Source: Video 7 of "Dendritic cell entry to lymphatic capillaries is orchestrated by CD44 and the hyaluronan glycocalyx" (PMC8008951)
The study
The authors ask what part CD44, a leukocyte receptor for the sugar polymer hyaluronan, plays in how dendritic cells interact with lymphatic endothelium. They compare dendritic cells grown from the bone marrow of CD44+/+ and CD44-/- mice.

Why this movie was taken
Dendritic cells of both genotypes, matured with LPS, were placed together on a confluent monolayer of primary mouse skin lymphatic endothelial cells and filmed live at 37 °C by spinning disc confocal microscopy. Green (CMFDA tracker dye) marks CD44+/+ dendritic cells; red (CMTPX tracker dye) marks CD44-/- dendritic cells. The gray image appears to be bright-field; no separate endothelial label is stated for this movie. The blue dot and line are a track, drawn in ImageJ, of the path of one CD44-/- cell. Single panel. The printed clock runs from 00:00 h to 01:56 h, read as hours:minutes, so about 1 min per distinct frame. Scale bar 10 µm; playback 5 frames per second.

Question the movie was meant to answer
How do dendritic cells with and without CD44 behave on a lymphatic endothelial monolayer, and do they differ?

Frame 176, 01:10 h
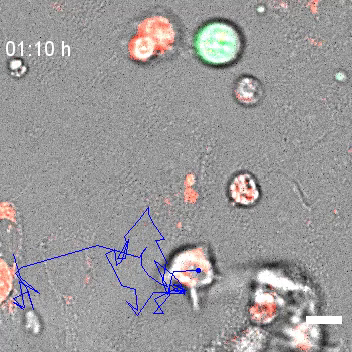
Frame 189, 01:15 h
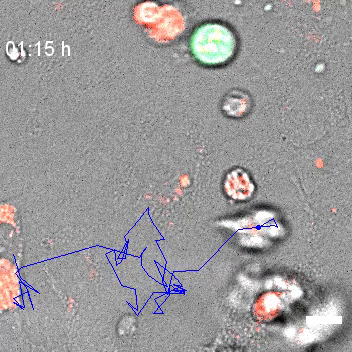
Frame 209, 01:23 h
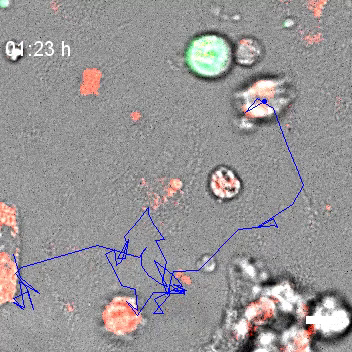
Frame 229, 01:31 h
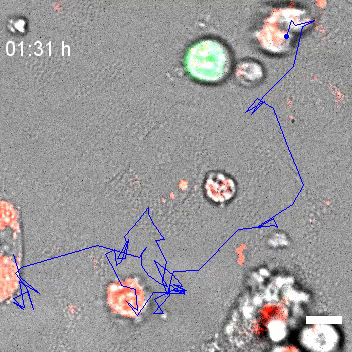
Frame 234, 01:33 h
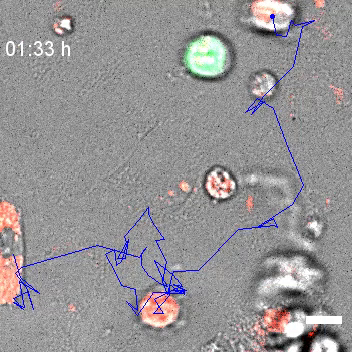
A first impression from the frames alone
Several unrelated objects follow nearly the same route the tracked CD44-/- cell took at 01:10-01:16. Seen: a second, large CD44-/- cell enters near the bottom at about 01:22. At 01:39-01:49 it lies almost on top of the tracked cell's drawn path, roughly half an hour after that run, then leaves in the same general direction. A small refractile body with a CMTPX fragment (about 01:22-01:32) and later refractile bodies (about 01:46-01:56) take a broadly parallel course. Inference: this is a repeatable lane. It could be a convection streamline, a groove or border in the endothelium, or an adhesive trail left by the first cell. Passive debris using it favours flow, so the tracked cell's 01:10-01:12 run is less secure evidence of self-driven crawling than the notes imply. Cells that rough up their rims while using the lane could be crawling within or along it. The notes treat these journeys separately.

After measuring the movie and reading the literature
Loose cells and debris mostly drift one way
In this one film a second loosely held immune cell retraces a short part of the first cell's path, but most fast-moving specks and cells elsewhere in the picture head roughly the same way, so a broad drift over the cell layer is a likelier, though untested, reason than a special lane.

What could not be tested comes first. There are no beads, no sealed-chamber control and no junction stain, so the cause of the shared direction is inferred. This is one movie, and four others gave no convincing common drift.

The authors use the film to show that a dendritic cell lacking CD44 holds on loosely and wanders. The first reader saw other objects using the tracked cell's route and suggested a lane, perhaps a current.

The overlap is real but short. One later CD44-/- cell passes within 0.1-1.7 um of the first cell's route from about 01:41 to 01:51, then goes right where the first turned up. So close an overlap arises in 1.6% of random sideways shifts, or 8-15% if any of 5-10 moving objects could have produced it. That is weak evidence for a lane. Debris travels alongside, at median distances of 3.1 to 13.8 um, and no endothelial border is visible along the route.

The wider pattern is a bias across the picture. Of 20 fast-mover tracks, 18 go right; of 13 lying more than 20 um from the corridor, 12 do. The monolayer does not shift. The bias depends on selection: without the speed cut it is 21 of 27, with a lower distance cut 23 of 34, and for debris-sized tracks 16 of 24. Tracks are not all separate objects. Fast movers share a heading; slow ones much less so, as would be expected if they were intermittently stuck, though crawling or tracking noise could do the same.

A red fragment also travelled right around the time of the tracked cell's fast 01:09-01:12 run, but it first went left and up, and passed the other side of a resting cell. I withdraw my earlier distances for it. The tracked cell's run, up to 16 um in a minute, could therefore be partly passive, but this is not shown. The cell changes shape and takes large steps in other directions too.

For the paper, the statement that these cells are loosely attached is unaffected. Path length as a measure of crawling is less secure for loose cells in this one film; I did not show that Fig 4 is affected, and its genotype difference holds with dyes swapped. The text passages, Fig 4 and review history do not discuss drift or shared routes. Evaporation flow is a known nuisance. A trail left by the first cell cannot be excluded on one pair, but is unlikely. Beads or killed cells in the same well would decide it.

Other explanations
(1) Independent crawling plus chance overlap, about 22%. For: 8-15% chance of such an overlap among several movers; cells are motile; bias weak among slow debris. Against: leaves unexplained 12 of 13 fast tracks away from the corridor going right.
(2) Physical lane, groove or endothelial border, about 10%. For: second cell within 1.7 um for about 10 min. Against: no border visible along the route in median bright-field; debris spread 0.6-18 um to the sides; the two cells part at x about 290-300. No junction stain, so not excluded.
(3) Adhesive or chemical trail left by the first cell, about 5%. For: order in time and close overlap. Against: 1 pair only; debris moves likewise elsewhere; no residue seen on this stretch.
(4) Stage drift or drawing error, about 2%. Against: a check.

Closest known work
PMC8008951 (opened): the same movie; reports loose attachment and longer paths. Left over here: the common heading and the one overlap. PMC3118187 (opened): nearest on method; plugs its chamber 'to prevent flow due to liquid evaporation'; same class of nuisance, different chamber and cells. PMC5541742 (opened): loose cells are moved by drug addition and had to be set in agarose; different cause. PMC11294460 (opened, passages only): DCs transmigrate at lymphatic multicellular junctions; preferred exit sites, not shared routes. PMC9091308 (abstract only): hyaluronan-coated vesicle trails in breast cancer cells; nearest trail precedent. Nothing left as new biology.

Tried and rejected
Stage drift (none). Automatic blue-dot extraction in a check failed; its step statistics and lane distances are discarded, and the call-19 version is used only for 01:08-01:20 and loosely elsewhere. Fragment A's hand path in a check was partly wrong and its distances and top step are withdrawn. Step synchrony: inconsistent. Common drift in other movies: not established. Visible border along the route: not seen. Relaxing the speed cut weakened the heading bias.

